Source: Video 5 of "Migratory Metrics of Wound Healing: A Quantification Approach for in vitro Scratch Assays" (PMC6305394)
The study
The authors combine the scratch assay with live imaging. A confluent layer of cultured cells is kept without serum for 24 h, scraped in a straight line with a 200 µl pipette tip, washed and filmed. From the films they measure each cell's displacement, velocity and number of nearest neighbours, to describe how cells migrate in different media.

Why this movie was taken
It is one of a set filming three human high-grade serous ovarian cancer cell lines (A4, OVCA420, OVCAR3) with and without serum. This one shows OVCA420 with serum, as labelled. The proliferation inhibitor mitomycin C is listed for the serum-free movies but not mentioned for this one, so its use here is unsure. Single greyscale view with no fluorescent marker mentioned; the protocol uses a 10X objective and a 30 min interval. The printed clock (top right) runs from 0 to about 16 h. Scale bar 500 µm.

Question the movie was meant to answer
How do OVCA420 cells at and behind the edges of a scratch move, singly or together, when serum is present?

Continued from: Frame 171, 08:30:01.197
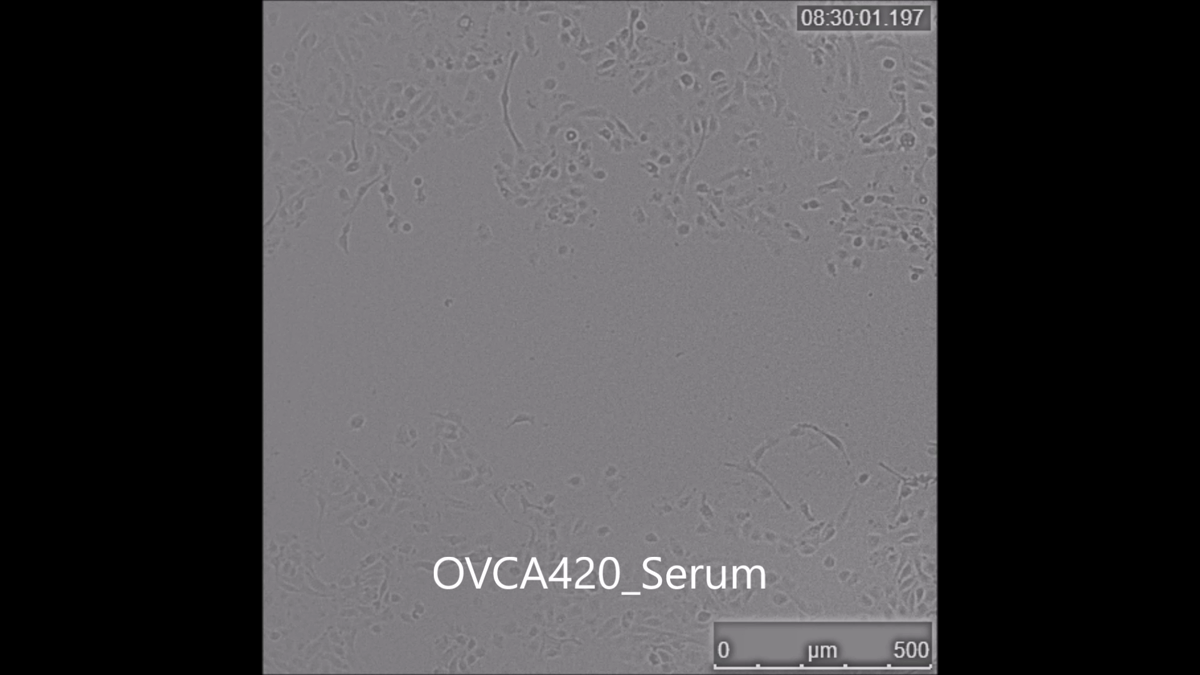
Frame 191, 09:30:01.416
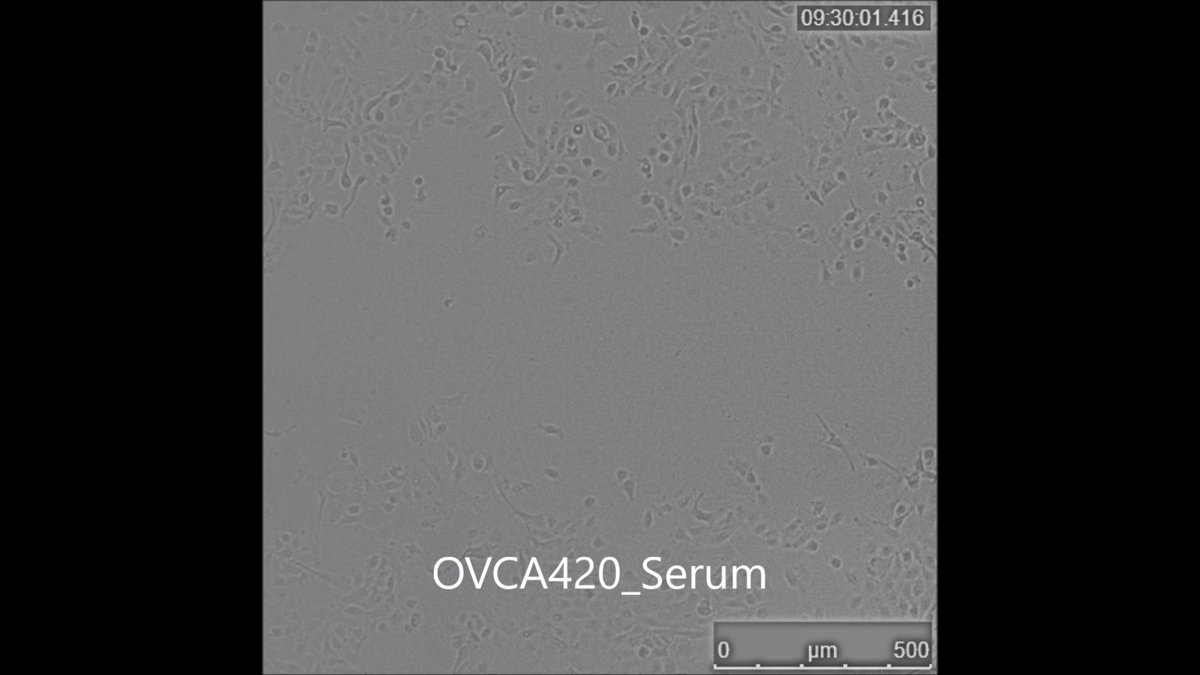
The OVCA420 cells swap leaders and contacts within half an hour, so protrusion again outpaces net closure. In the lower sheet, the arch breaks apart by 9 h. One of its cells now stands alone with several opposed processes, as if competing lamellipodia pull it in different directions, so the sideways link was brief. The isolated cell farther along that front travels about 70 µm parallel to the wound rather than across it, while the loose group nearby gains roughly 30 µm.

At the upper margin, the round cell ahead of the centre stays round and shifts only about 15 µm along the wound by 9 h, then spreads into a bent spindle: it was viable and had only been poorly spread. The spindle cell I called nearly alone is no longer at its lead. By 9 h a stretched cell lies about 30 µm farther back, in line with the sheet, so a thin tether may have survived and drawn it in. The round cell beyond the refractile cluster and its companion move a little farther out together. Deeper in, cells gather at the stretched cell's upper end, apparently restoring contact there.

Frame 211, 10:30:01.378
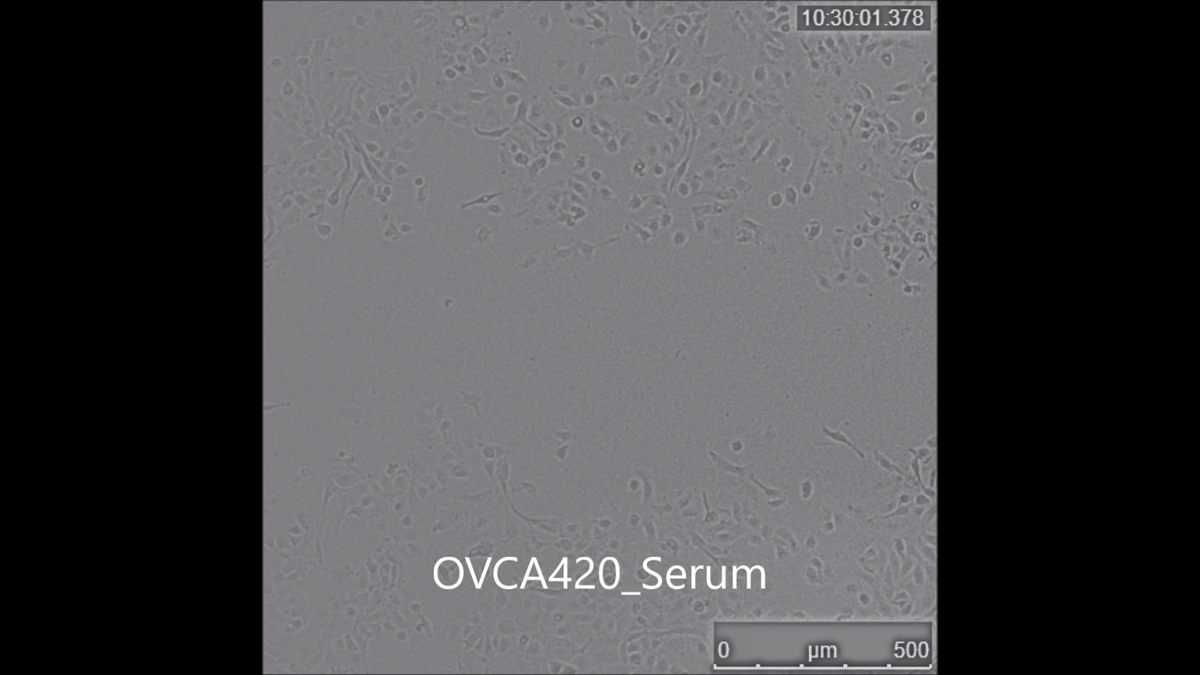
The OVCA420 cells keep breaking and remaking contacts, though a few now advance in small groups. In the upper sheet, the contact regained by the long stretched cell does not hold: by 10 h it no longer spans its patch, and shorter, differently oriented cells lie there, so an anchor probably let go and actomyosin shortened the body. The bent spindle seems to have turned along the margin. Near the refractile cluster, three edge cells flatten and move about 20 µm into the gap side by side, perhaps independently.

Just behind, a spindle-shaped cell and its neighbours give way to three round bodies, one trailing a thin process. That suggests weakened adhesion and retraction, though mitotic rounding remains possible.

At the lower front, the cell with opposed processes becomes bipolar, as if one polarity axis won, without clear forward movement. Nearby, a follower closes roughly 50 µm on a slower leader, so cells can regroup after moving separately.

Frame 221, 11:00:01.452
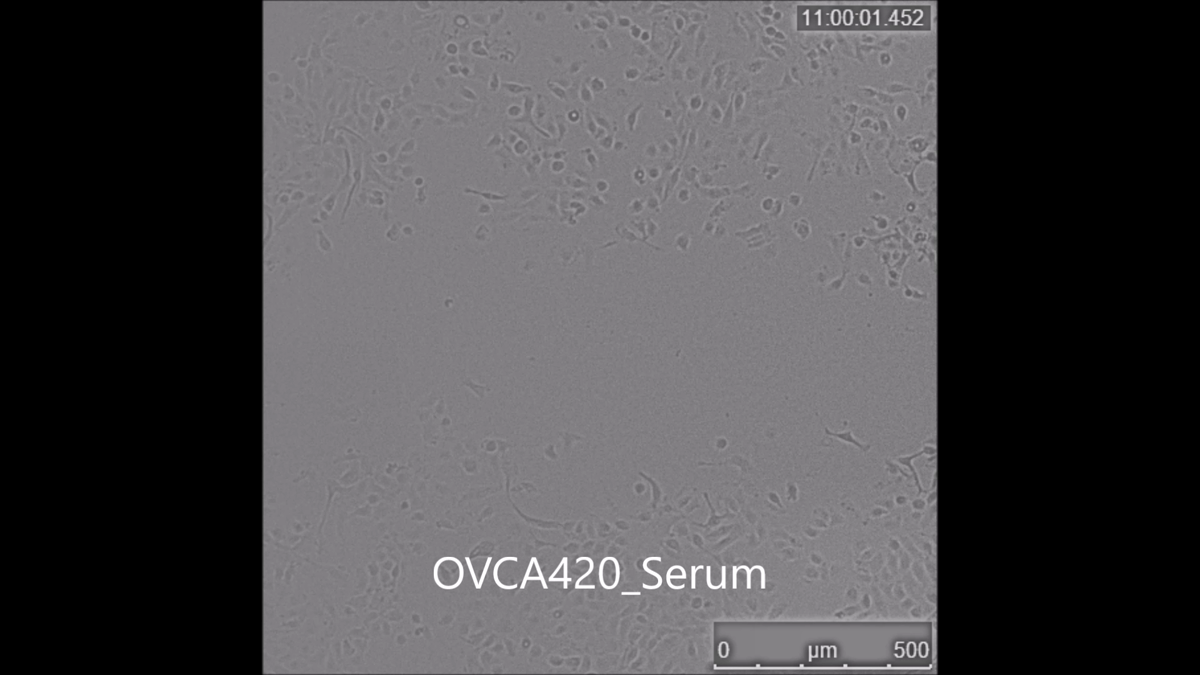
The OVCA420 cells are still changing shape and partners faster than they close the gap. In the lower sheet, the cell farthest ahead moves about 30 µm forward and shortens its tail, as if myosin pulled in the rear after its adhesions released. Behind it, a long arched cell loses its thick forward body and now curves as a thinner strand, so its front probably flattened or its cytoplasm shifted rearward. A touching pair separates. Farther along, a round frontline cell travels roughly 35–40 µm along the wound, the slower leader behind it turns sideways, and the bipolar cell forks at its ends without advancing.

In the upper sheet, a very long cell shortens or breaks contact. The three round bodies shift toward the gap together, apparently leaving the thin process behind. That favours weakened adhesion and possible drift; no daughters are clear. The bent spindle is gone, and a branched cell now lies about 100 µm along the margin, but I cannot tell whether they are the same.

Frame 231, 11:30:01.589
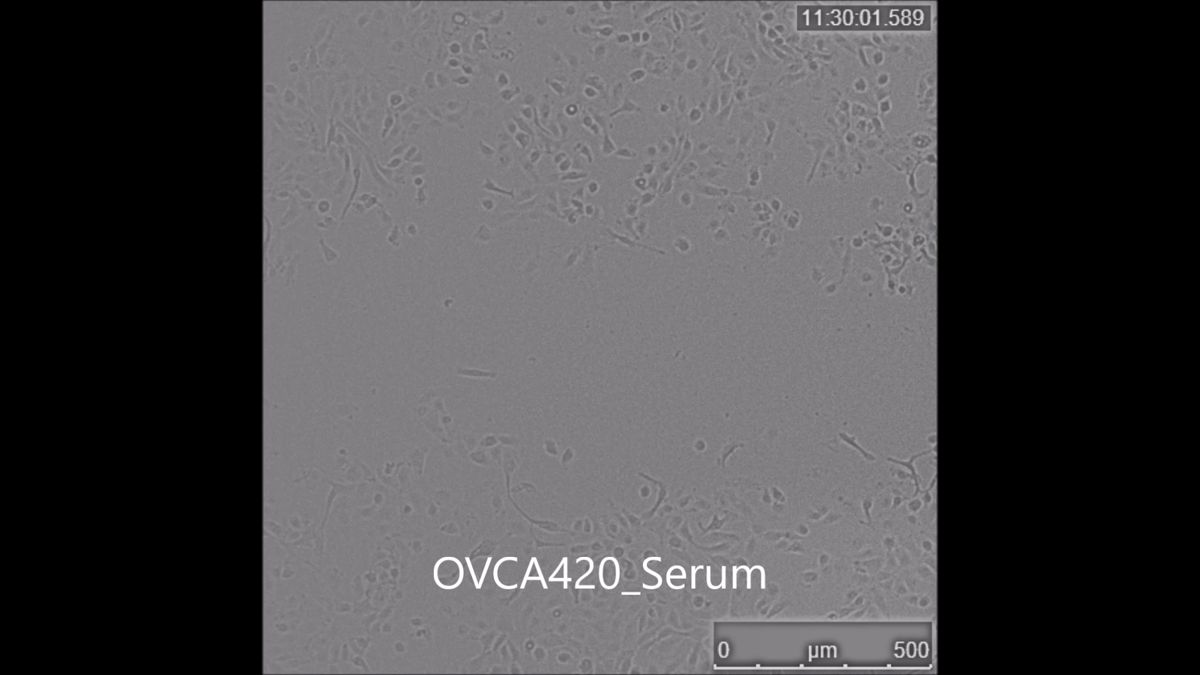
The OVCA420 cells keep moving, but having a polarity axis does not mean heading into the gap. The foremost cell of the lower sheet gains another 35 µm or so, yet now lies stretched along the wound with no neighbour visibly touching it, so a solitary leader can advance without holding its direction. Farther along, the round frontline cell travels about 50 µm more parallel to the wound while the cell behind it curls up. The formerly forked cell becomes a straight spindle and slips slightly back, probably because myosin pulled in its weaker protrusions. A faint, spread cell near the front gives way to a compact one about 40 µm farther back.

In the upper sheet, the branched edge cell also resolves into one long axis, pointing obliquely. Near the refractile cluster, a patch of parallel cells is replaced by a knot of small round bodies beside the earlier round cells. Reduced spreading and regrouping seem likelier than several simultaneous divisions, but their identities cannot be traced. This margin barely advances.

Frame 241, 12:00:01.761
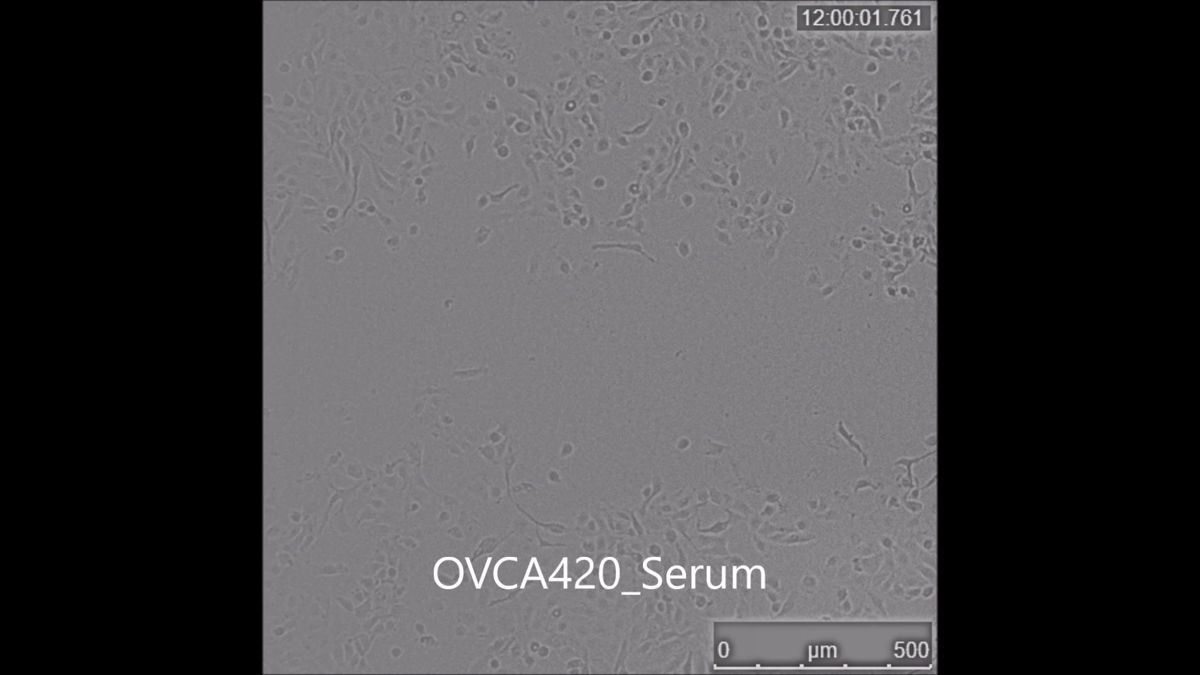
The OVCA420 cells mostly turn in place or drift along the wound, so this half hour adds little closure. In the lower sheet, the solitary leader stalls, shortening by about 20 µm without advancing, as if myosin pulled in a weakly held end. The round frontline cell travels roughly 40 µm farther along the wound. The curled cell behind it appears to flatten into a faint, branched shape and keep pace, so two separated cells can share a heading. The straight spindle, in contrast, swings more steeply toward the gap, and its tip gains about 25 µm.

At the upper margin, the long edge cell turns the other way: its rear swings forward until it lies more nearly along the wound. Near the refractile cluster, the knot of small round bodies loosens into flatter, angular cells. This supports reversible loss of spreading over several simultaneous divisions, although individuals still cannot be traced.

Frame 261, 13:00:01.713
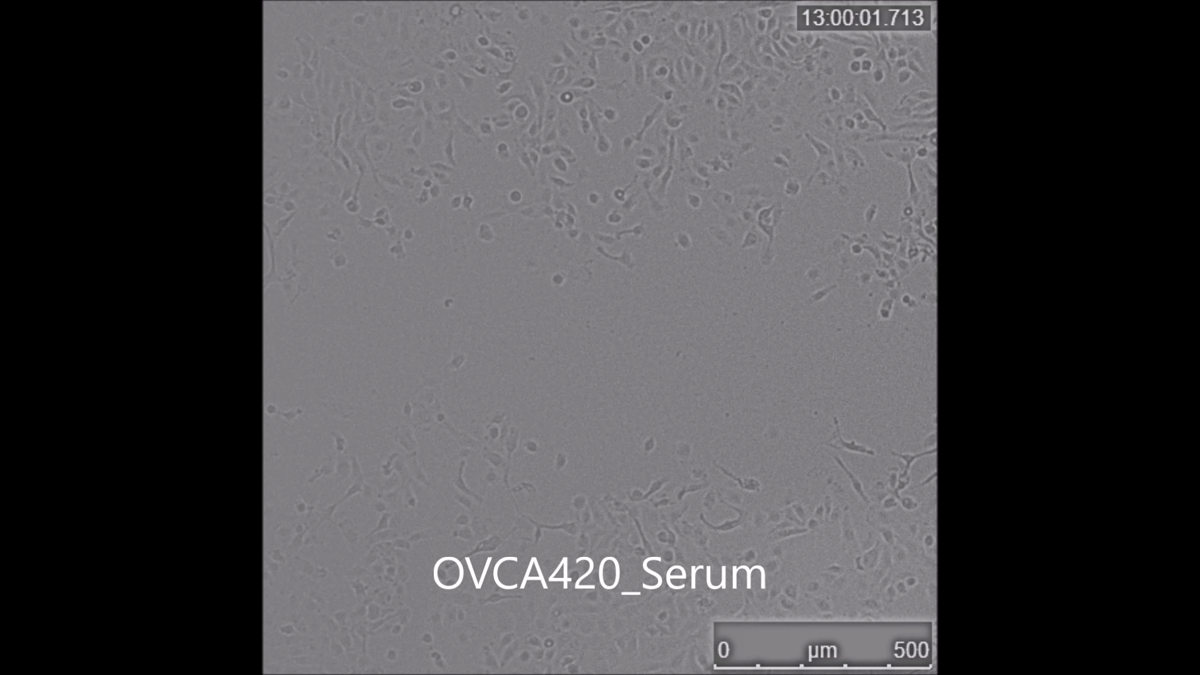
The OVCA420 cells make a few small gains, mostly singly, while travel along the wound remains fastest. In the lower sheet, the solitary leader resumes, becoming compact as it moves about 25 µm farther into the gap. The round frontline cell covers roughly 80 µm along the wound, and a faint follower keeps pace without visible contact, strengthening the case for a shared heading. The steep spindle's body swings back along the wound but leaves a thin process pointing into the gap. Behind it, another cell stretches a long process the same way. Deeper in, the long arched link breaks or thins beyond detection.

In the upper sheet, a still-round edge cell advances about 30 µm. Beside the refractile cluster, two small round cells separate. One, which came out of the cluster, elongates and gains about 50 µm, so rounded cells here can move before spreading fully. The other is the once-isolated cell, still round beside its companion, and gains about 20 µm. Another round cell instead backs away from the gap by nearly 50 µm. Just behind the margin, a flat cell rounds into a smooth bright sphere by 13 h, as at entry into mitosis; two daughters would confirm it.

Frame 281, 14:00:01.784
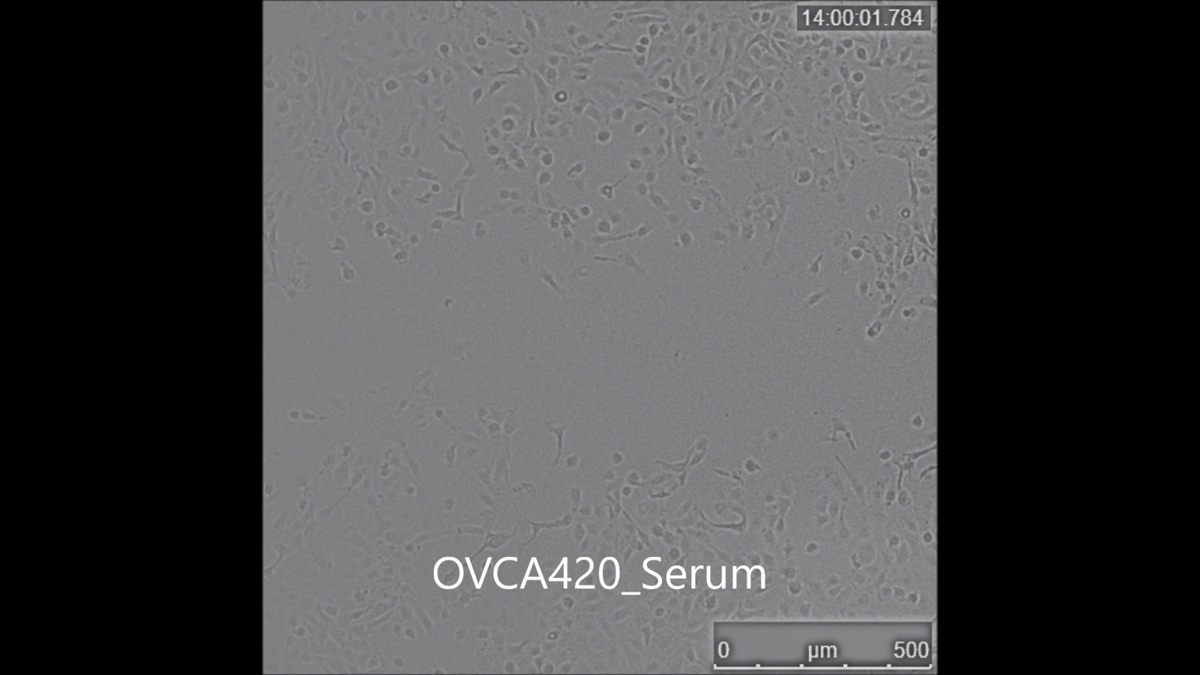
The OVCA420 cells show parts of the crawling cycle in single cells, and one appears to divide. In the lower sheet, the spindle that had left a thin process pointing into the gap becomes compact near it by 13.5 h, its body about 40 µm along, then forks without gaining more ground. Probably the front adhesions held while myosin hauled in the rear, before new protrusions competed. Elsewhere on that front, two compact cells meet at 13.5 h; by 14 h one of them has a forked front and a long tail. The solitary leader instead flattens into a faint, branched shape and creeps ahead by about 25 µm. The round frontline cell continues along the wound for about 70 µm but drifts back toward its sheet, and its follower no longer clearly keeps pace, so their shared heading was temporary.

Behind the upper margin, the bright sphere is replaced by two small touching bodies at 13.5 h, which lie about 25 µm apart and look flatter by 14 h. This is very probably a division, so proliferation was not fully blocked here. The round cell out in the gap elongates almost in place, so it polarises before travelling. Below the refractile cluster, the foremost cell advances about 60 µm, with elongated bodies lined up behind it. This could be a short file, though a shared pull is not proven.

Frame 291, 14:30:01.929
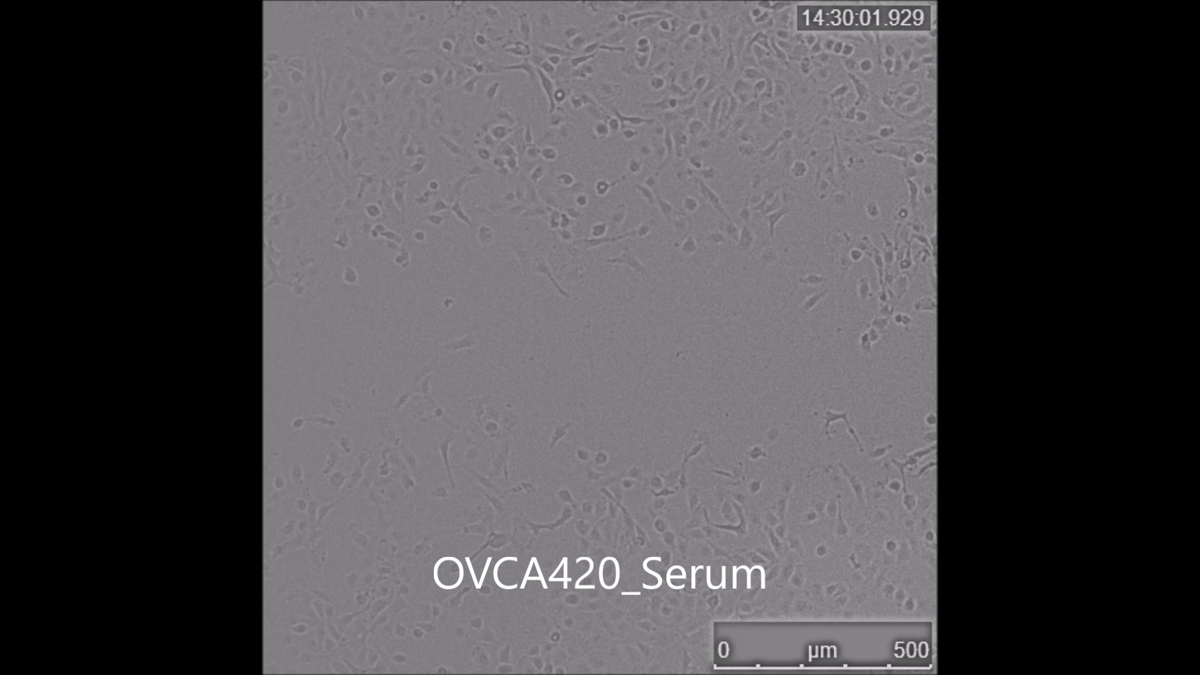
The OVCA420 cells repeat their extend-and-retract cycle, and a linked group is among the strongest in forward movement. Below the refractile cluster, the foremost cell gains about 30 µm while cells behind it shift the same way and form a narrower, more continuous chain. That strengthens the case for a short file, although traction through cadherin contacts remains a guess. Nearby, a lone spindle advances about 30–40 µm but swings parallel to the wound beside its neighbour. The touching doublet next to the file is the once-isolated round cell with its companion, still together after more than 6 h, so it is not a fresh pair of daughters.

In the lower sheet, the long-tailed forked cell shortens into a compact diamond, its rear drawn up roughly 40 µm while its front barely moves, so myosin contraction probably outlasted the competing protrusions. The solitary leader regains a compact shape along the wound without clear progress. The cell out in the gap from the upper sheet stretches a thin process inward while its body lies slightly farther back, so it extends without yet translocating. Behind that margin, the two probable daughters stay side by side and continue to flatten.

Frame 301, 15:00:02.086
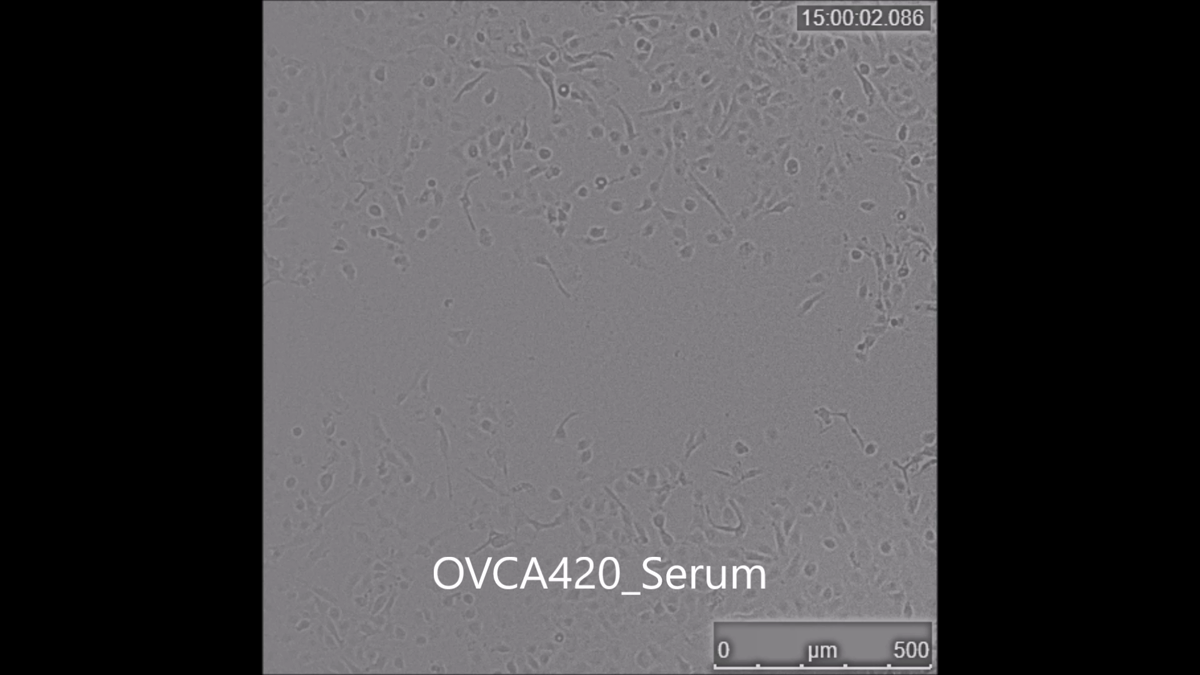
The OVCA420 cells keep extending further than they travel, so the gap narrows little. In the lower sheet, the compact diamond restarts its cycle: it sends a curved process about 30 µm into the gap while its body stays put, so new protrusion precedes hauling. The solitary leader spreads into a triangle and gains about 20 µm. Along the same front, the former steep spindle has spread, and a beaded thread now joins it to a round cell that half an hour earlier was a separate spindle, so this is probably a link between two cells. Farther back, a long cell stretches until it appears to reach a round cell ahead, while another loses its thin process and rounds up. Contacts are still being made and lost side by side.

From the upper sheet, the cell out in the gap thickens along its length, but its tip holds, so it still has not translocated. A branched edge cell retracts its gapward arm and turns along the wound. Below the refractile cluster, the file adds only about 20 µm, and the round cell and companion beside it move up against it, so the group gathers cells as it goes.

